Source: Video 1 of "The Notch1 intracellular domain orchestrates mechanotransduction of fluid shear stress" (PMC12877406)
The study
The authors use cultured primary human dermal blood microvascular endothelial cells (hdBECs) to ask how the shear stress of fluid flow activates the receptor Notch1. They combine live and fixed imaging with biochemistry in cells kept static or under unidirectional laminar flow.

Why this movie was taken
To follow tagged Notch1 in a living cell before and after flow starts. The monolayer is mosaic: only some cells express Notch1-GFP (introduced by transduction), so neighbours may be present but unlabelled. Single panel, spinning disk confocal, one fluorescence channel, apparently shown in inverted grey, so darker means more Notch1-GFP. The cells sit in a parallel plate flow chamber driven by a peristaltic pump (20 dyn/cm2 stated for live imaging). The clock is minute:second; it starts at -04:30 under static conditions, flow begins at 00:00, and the last frame is 04:00. With 18 frames this is about 30 s per frame if evenly spaced. The arrow gives flow direction (left to right). Scale bar 10 µm.

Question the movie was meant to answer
Does the distribution of Notch1-GFP in the cell differ before and after flow starts, and if so where and how quickly?

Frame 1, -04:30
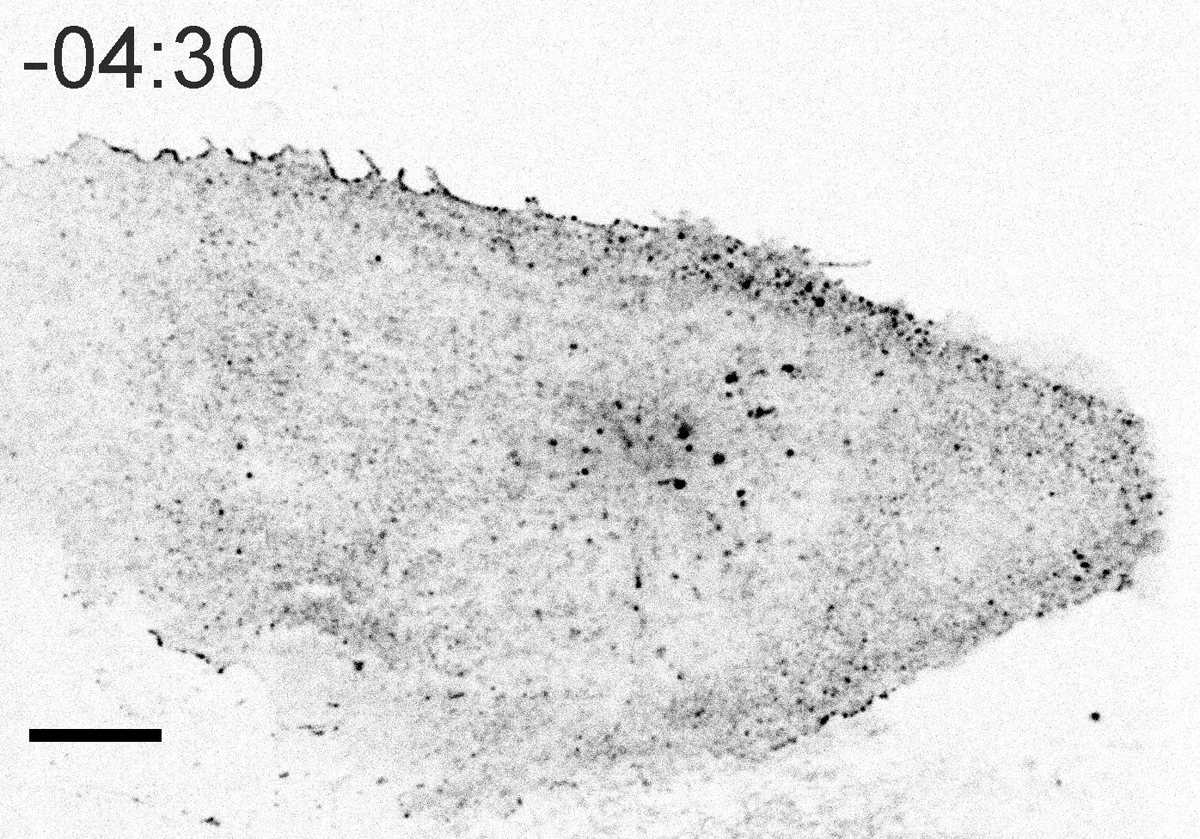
This endothelial cell is holding its Notch1 in a resting, widely dispersed arrangement, with no flow yet to give it a direction. Notch1 is a single-pass receptor that normally sits at the plasma membrane. In canonical signalling, known from other work, a ligand on a neighbouring cell pulls on it and exposes a cleavage site to ADAM10. γ-Secretase then releases the intracellular domain, which travels to the nucleus. Blood flow also activates Notch1 in endothelium, and the experiment asks whether shear stress first changes where the receptor sits.

Notch1-GFP forms a fine speckle across the cell, probably small clusters in the membrane and small vesicles beneath it. Larger, brighter bodies gather near the cell centre and are probably endosomes, lysosomes or other trafficking compartments holding receptor in transit. Receptor also lines parts of the margin, with a scalloped, spiky stretch along one side that may be contact with an unlabelled neighbour, and dense puncta further along that same side. The tapered end that will face downstream has scattered puncta but no dominant accumulation, although its extreme end meets the edge of the illuminated field, so the true tip may lie just outside. The cell is therefore uneven before stimulation, and this pattern is the baseline. The GFP reports receptor location, not cleavage or signalling.

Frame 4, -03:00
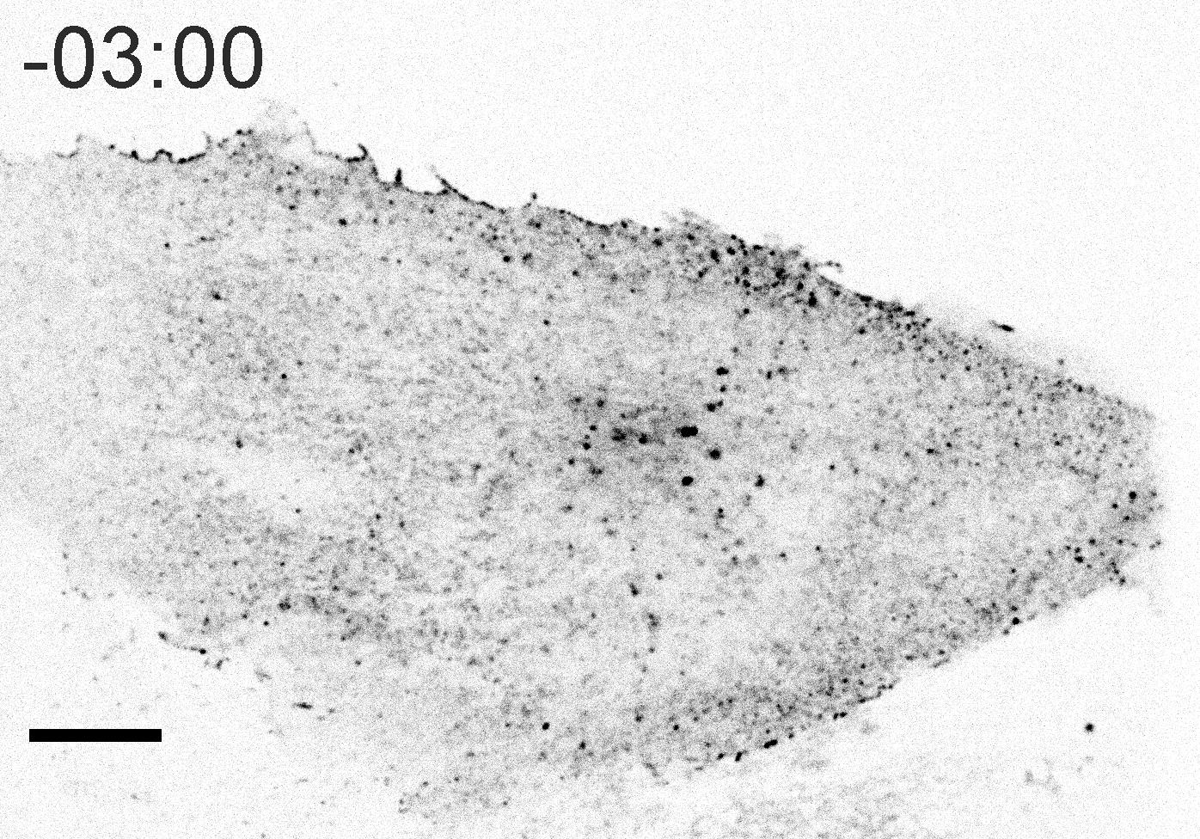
Without flow, the cell keeps its Notch1 in motion but does not polarise it. The larger receptor-bearing bodies beside the cell centre change places from frame to frame. Some stretch briefly into short streaks, and several then line up in a row leading toward the central cluster, with fewer left on its outlying side by -03:00. This is what endosomes hauled along microtubules by motor proteins would look like, perhaps inward toward a perinuclear sorting area, though 30 s sampling cannot follow each one and some may simply leave the focal plane.

The edge is active too. On the scalloped side the cell pushes out a small, faintly labelled veil between the spikes, probably an actin-driven ruffle, while neighbouring spikes largely persist. Puncta along the margins rearrange, yet the future downstream tip gains no clear accumulation. Trafficking and ruffling are therefore part of the static baseline, so a flow response must show as a sustained, directional shift beyond this.

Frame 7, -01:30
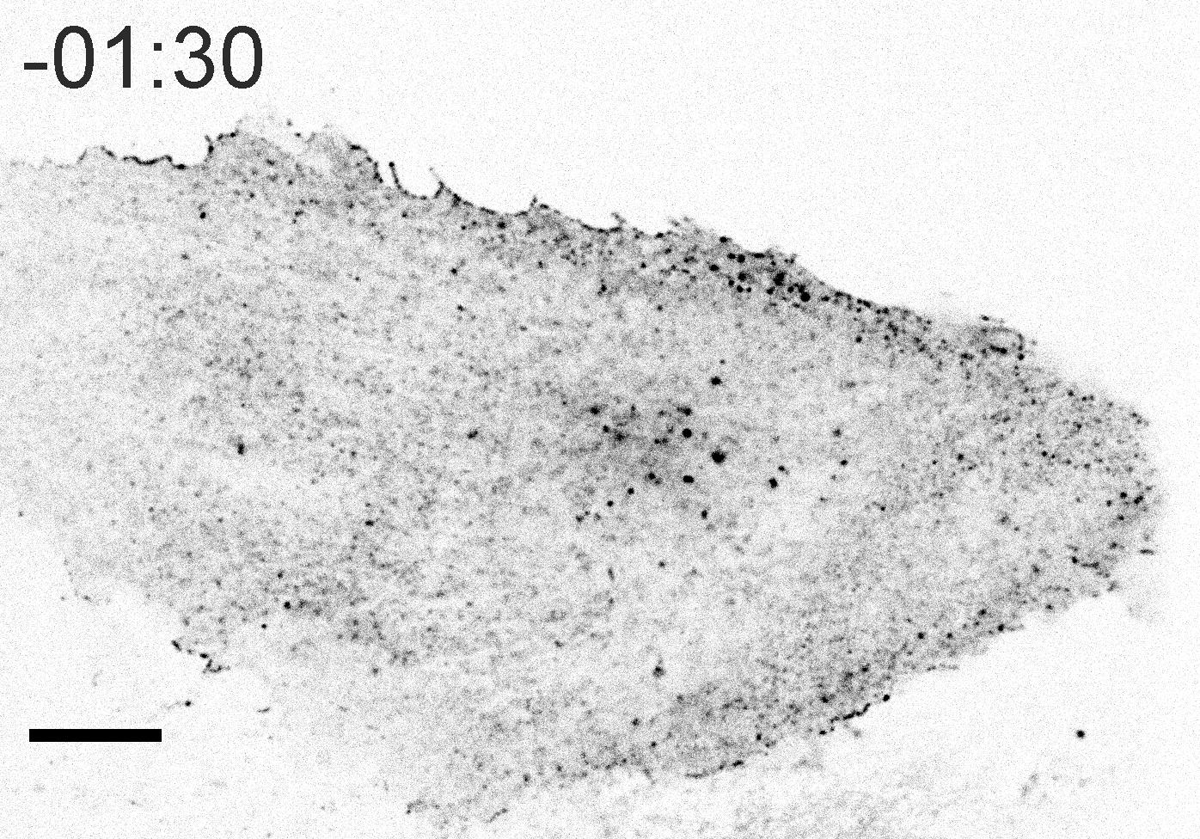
The cell continues to shuffle Notch1 among compartments and remodel its edges, still without flow and without net polarisation. The inward convergence suggested earlier does not continue: by -01:30 the row leading into the central cluster has broken up, and the bodies around it are more spread out. Several of the largest shift only slightly between frames while smaller ones change places. That mix fits endosomes that alternate between pausing and short microtubule-based runs, though motors are not visible here.

At the margin nearer the future downstream end, a receptor-rich spot just outside the main edge lengthens into a streak by -02:00, then becomes a curved fold by -01:30. This is probably a membrane ruffle, where folded membrane can concentrate signal without new receptor arriving. The veil on the scalloped side also fills in further. Short receptor-lined streaks appear near the downstream tip, but the tip gains no sustained accumulation, so even edge enrichments there can arise without shear.

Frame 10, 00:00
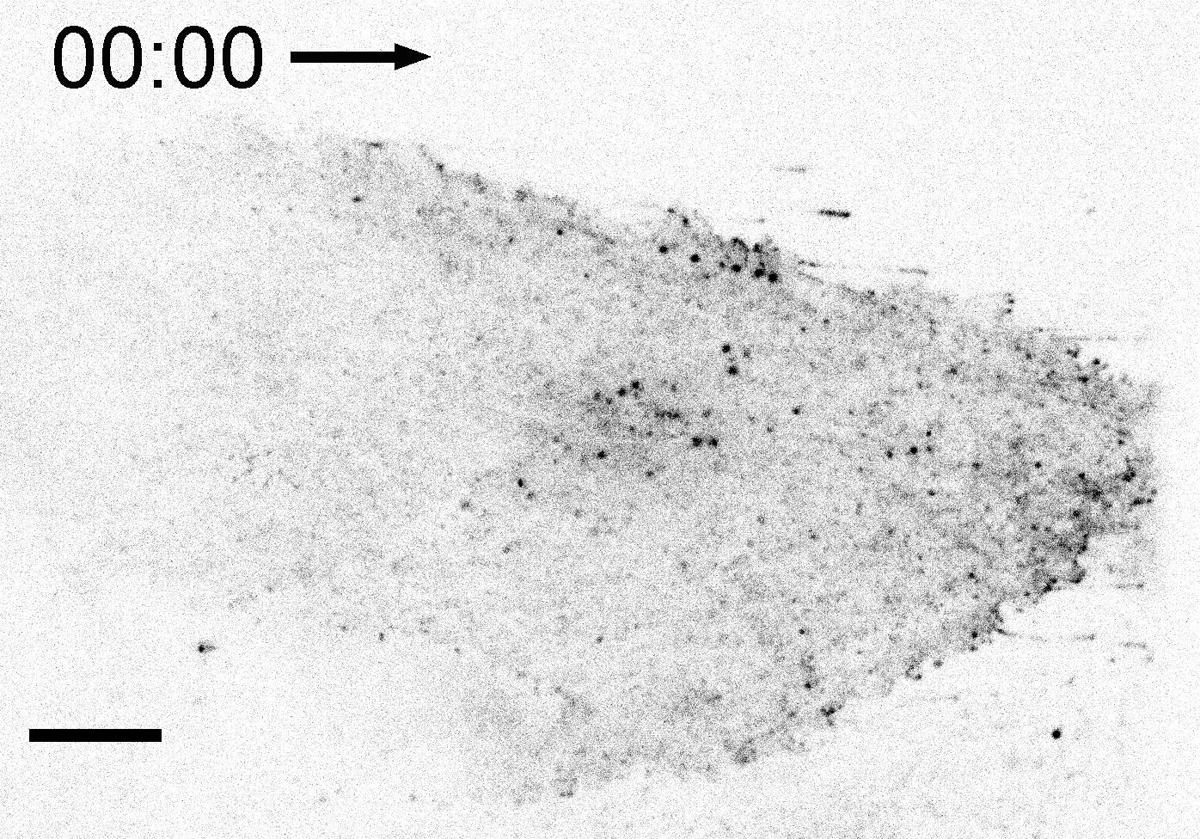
Flow has abruptly changed the balance of Notch1 along this cell, the first directional change in the movie. Through -00:30 the receptor stays dispersed, the edges keep ruffling and a few bodies sit out from the central cluster toward the future downstream end. By the first flow frame, the upstream half has lost most of its fine speckle and the receptor-lined spikes have largely vanished, while a patch near the downstream tip stands out. Receptor density in the downstream interior goes from about 1.3 to about 2.6 times that of the upstream half.

This is a shift in proportion, not yet a proven gain at the tip. Image contrast rises about 1.7-fold from this frame on, and allowing for that, signal falls everywhere, by roughly 70% upstream and a third near the tip. The central bodies stay in place but dim at the same moment, as would happen if the start of flow shifted or tilted the focal plane. Focus alone would have to act unevenly to leave the tip least affected, so some receptor may already be moving.

Ordinary membrane diffusion would cover only a few micrometres in 30 s, far less than the cell's length. Drag on Notch1's large extracellular domain, or on the membrane carrying it, could move it faster; in artificial bilayers, liquid flow does push and concentrate proteins that protrude from the membrane (PMC6102267). Fine streaks outside the margin run parallel to flow, perhaps membrane tethers drawn out by shear or drifting fragments. Whether the polarity persists is still open.

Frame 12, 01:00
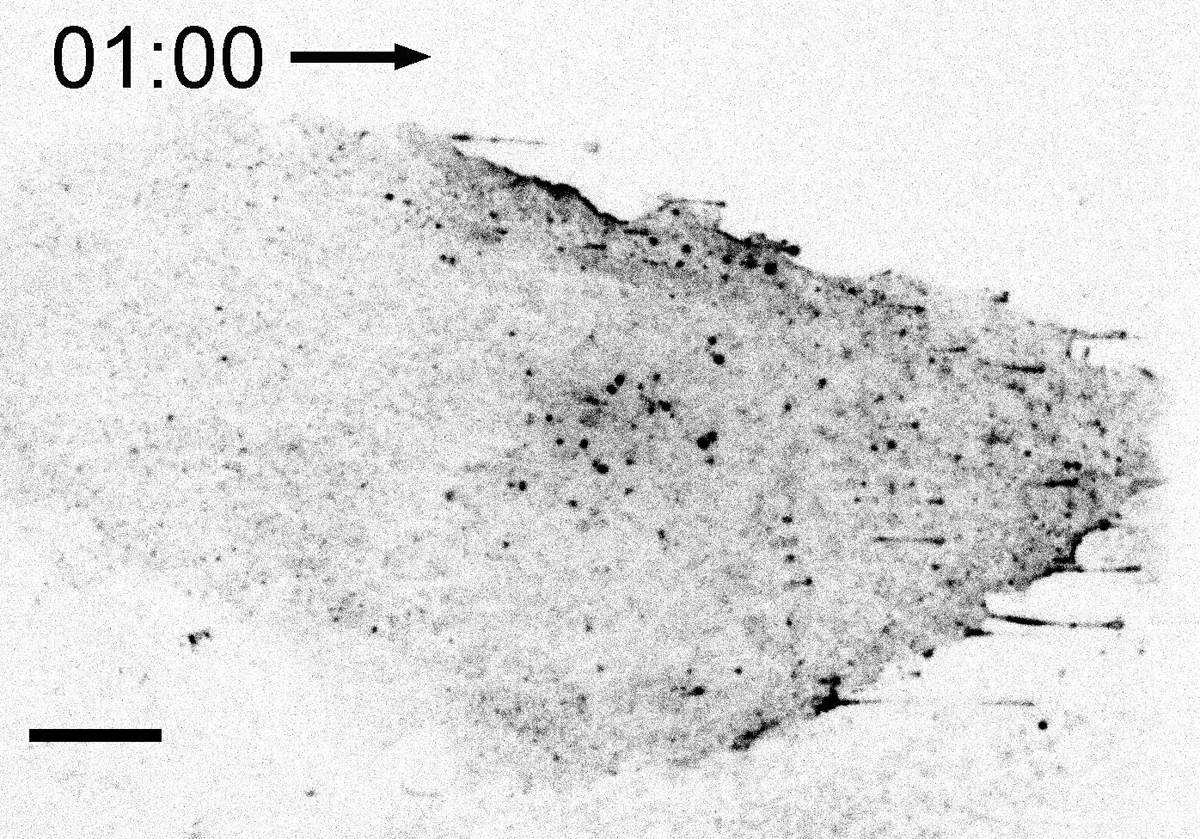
Under sustained flow, the cell keeps its Notch1 polarised and begins to concentrate it along the margins that face downstream. By 00:30 receptor is thickening along these edges. By 01:00 it forms a nearly continuous band along much of one flank, while the other flank carries only separate short dense segments, several at the base of a thread, and the tip patch is more broken up. Contrast is steady across the flow frames, so this edge gain is real. It fits receptor swept along the membrane and stopped at the cell border, although edge folding could also concentrate signal.

Membrane is probably being pulled too. Receptor-bearing threads, some about 10 µm long and several with beaded ends, now extend downstream from the margin, with scalloped edge between some of them. Their attachment favours tethers over drifting fragments. Shorter parallel streaks within the cell outline suggest drag on the upper surface, since retraction fibres alone would not explain them.

The central bodies stay near the cell centre and have brightened again, so their dimming at 00:00 was probably focal. Upstream, only a few puncta return and the overall level recovers little, so focus may explain part of the loss there. The internal pool is still not visibly polarised.

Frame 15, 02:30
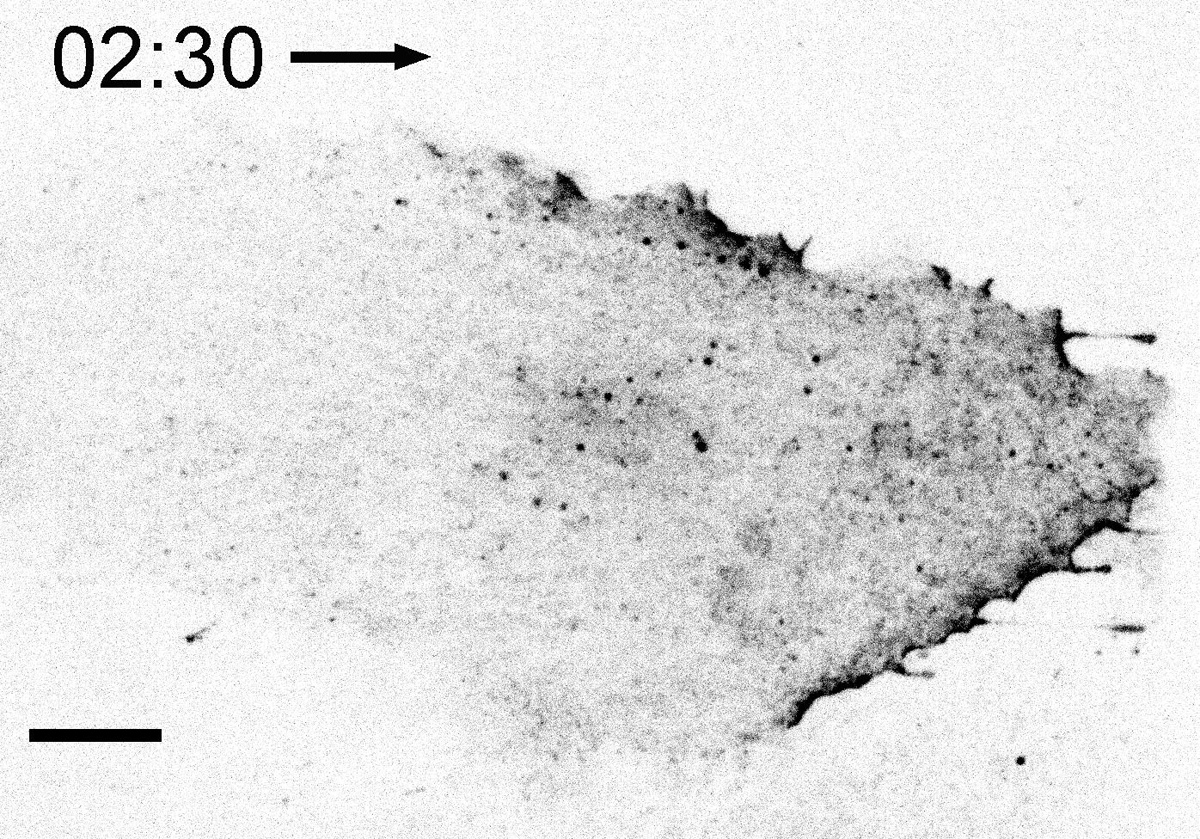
The cell's Notch1 polarity is no longer a transient reaction to flow onset: it persists and sharpens into a gradient along the flow axis. Receptor density in the downstream interior rises from about 2.8 to about 4.2 times that of the upstream half. Upstream speckle fades a little up to 01:30, losing the partial return seen at 01:00, and then levels off, so the continuing change is mainly a downstream gain. Receptor condenses into a nearly unbroken band along the flank that had only short segments, while the other flank's band fragments toward its upstream end and strengthens around a notch near the tip. Bleaching is an unlikely cause, because the same cell kept its overall signal through four minutes of static imaging; focal drift could dim the upstream half, but does not readily explain the growing rim. Gradual buildup over minutes fits surface receptor drifting with shear and piling up at the border, though delivery or edge folding could contribute.

Membrane pulling continues less dramatically. Streaks over the cell disappear, most edge threads shorten or vanish, and a beaded fragment lies free downstream at 02:00, so some tethers probably break or retract. Concave edges between remaining points suggest tensed membrane held at adhesions. The central bodies become fewer and fainter without shifting downstream, so bulk endosome transport probably does not feed the rim.

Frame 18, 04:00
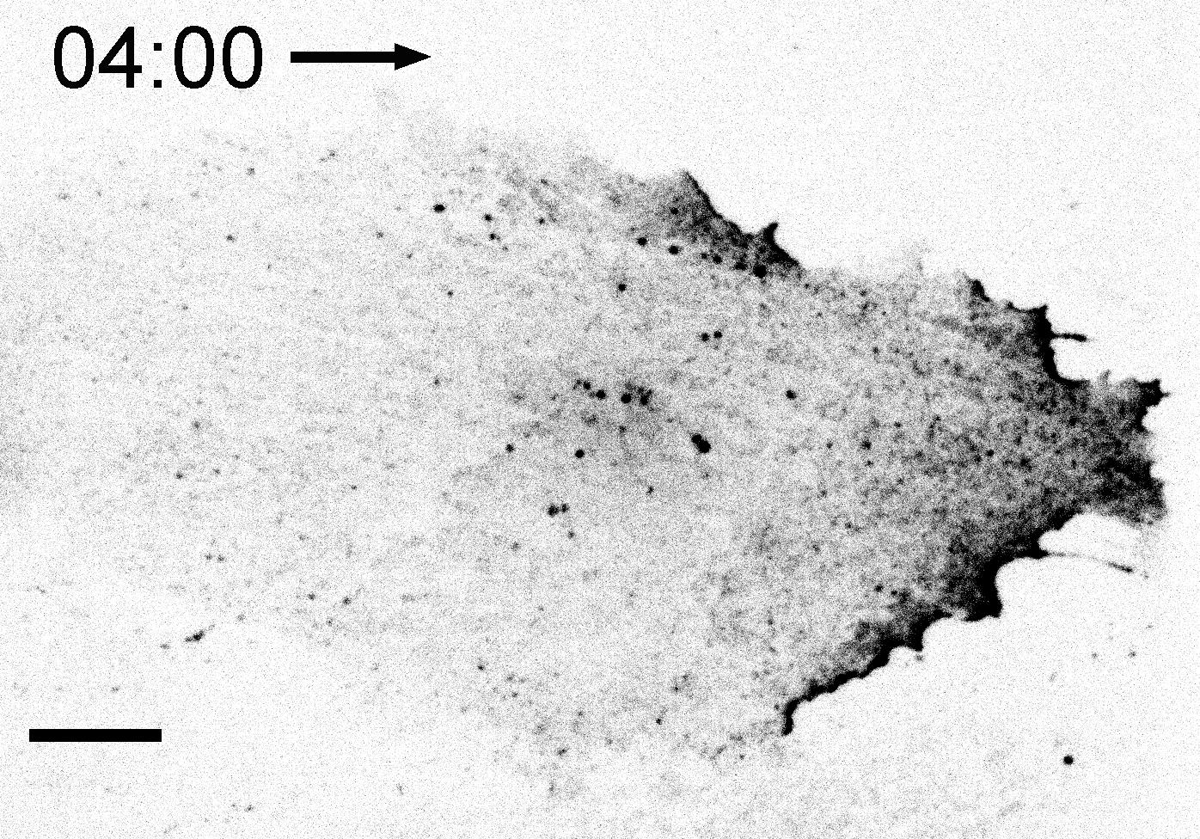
By four minutes of flow, the cell has turned its Notch1 polarity from a thin rim into a broad downstream cap. Receptor joins along the lower flank and fills the tip, then the density spreads several micrometres inward, as expected if surface receptor keeps arriving at a border it cannot easily pass. Thicker or folded membrane there could add signal. Meanwhile the other flank loses its most upstream receptor-rich edge, so enrichment narrows toward the tip. The upstream half is hardly dimmer than at 02:30, so the growing cap is not matched by visible loss there. The receptor may come from upper membrane outside the imaged plane, or partly from local delivery.

The downstream margin also reshapes: small scallops give way to deeper concave arcs between points, and parts of the edge draw in by about 2 to 4 µm, far more than the field drifts, probably through tension between adhesions. One tether shortens from about 7 to 3 µm while another lengthens, so membrane pulling continues locally.

The central bodies are distinct again and still central, so their dimming at 02:30 was probably focal. That favours redistribution of a surface pool over transport of these larger endosomes, but location alone does not show Notch1 cleavage or activation.

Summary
Notch1 sits in the endothelial plasma membrane and cycles through internal compartments, so flow could relocate it by dragging surface receptor or redirecting vesicles. From -04:30 to -00:30, without flow, the cell kept Notch1 dispersed as fine speckle, uneven edge puncta and larger, probably endosomal bodies near its centre. Bodies moved and edges ruffled, but no lasting polarity formed.

At 00:00, the first flow frame, upstream speckle and edge spikes faded, leaving receptor proportionally richer near the downstream tip, and thin streaks ran along the flow. By 01:00 receptor lined much of one downstream-facing flank and short stretches of the other, and membrane threads extended from the margin. By 02:30 it formed a gradient along the flow axis, and by 04:00 a dense downstream cap with concave edges. The central bodies stayed central. The simplest reading is that shear carries surface Notch1 until the cell border stops it, with membrane folding and local delivery as possible contributors. The movie shows receptor location, not cleavage or signalling.

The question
Yes: Notch1-GFP distribution differs after flow starts. Receptor density in the downstream interior is about 1.2 to 1.3 times that of the upstream half without flow, 2.6 times at 00:00, 4.2 at 02:30 and 5.4 at 04:00. Enrichment occurs at downstream-facing edges and the tip. The upstream loss appears almost entirely within one roughly 30 s interval, whereas the downstream gain builds over minutes. Other work also finds Notch1 at the downstream pole of arterial endothelial cells, and reversing the flow moves it to the new downstream pole in about 30 min (PMC5696341).

For this cell, the movie answers where, and how quickly the edge buildup proceeds. The static period is an equally long control in the same cell, with no polarisation and no detectable bleaching. The 00:00 step is less certain: contrast is raised from that frame on and the central bodies dim too, so a focal shift may account for much of the upstream loss. It does not explain the rim and cap that grow afterwards at constant contrast. The general question is answered only partly, from one cell without a membrane marker and with its extreme tip at the edge of the illuminated field. The study's other movie shows antibody-labelled Notch1 in crescents at the downstream ends of many cells, but they are already present in its first frame, so it does not time the onset.

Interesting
1. Enrichment follows local edge orientation. At 02:30 and 04:00, one flank carries separate dense patches ending at downstream-facing steps, with fainter margin between. Each step may trap drifting receptor. Moderately sure of the pattern, less of the cause; reverse the flow and compare Notch1 with a general membrane marker and an inert membrane protein of similar extracellular size.

2. Receptor-bearing threads appear with flow, and some later shorten, vanish or leave free fragments. They could be membrane tethers pulled by shear or retraction fibres, and might shed receptor. Fairly sure they contain membrane, unsure of their origin; image membrane and actin faster, and assay the outflow for Notch1-bearing fragments.

3. Central bodies do not polarise while the peripheral pool does, and after 01:30 the cap grows without further visible loss upstream. Its supply may be upper membrane outside the imaged plane, with trafficking contributing little. Moderately sure of the observation, less of the source, because small vesicles are unresolved; image full stacks through flow onset, label surface Notch1 before flow, photobleach the cap to track resupply, and block endocytosis or recycling.

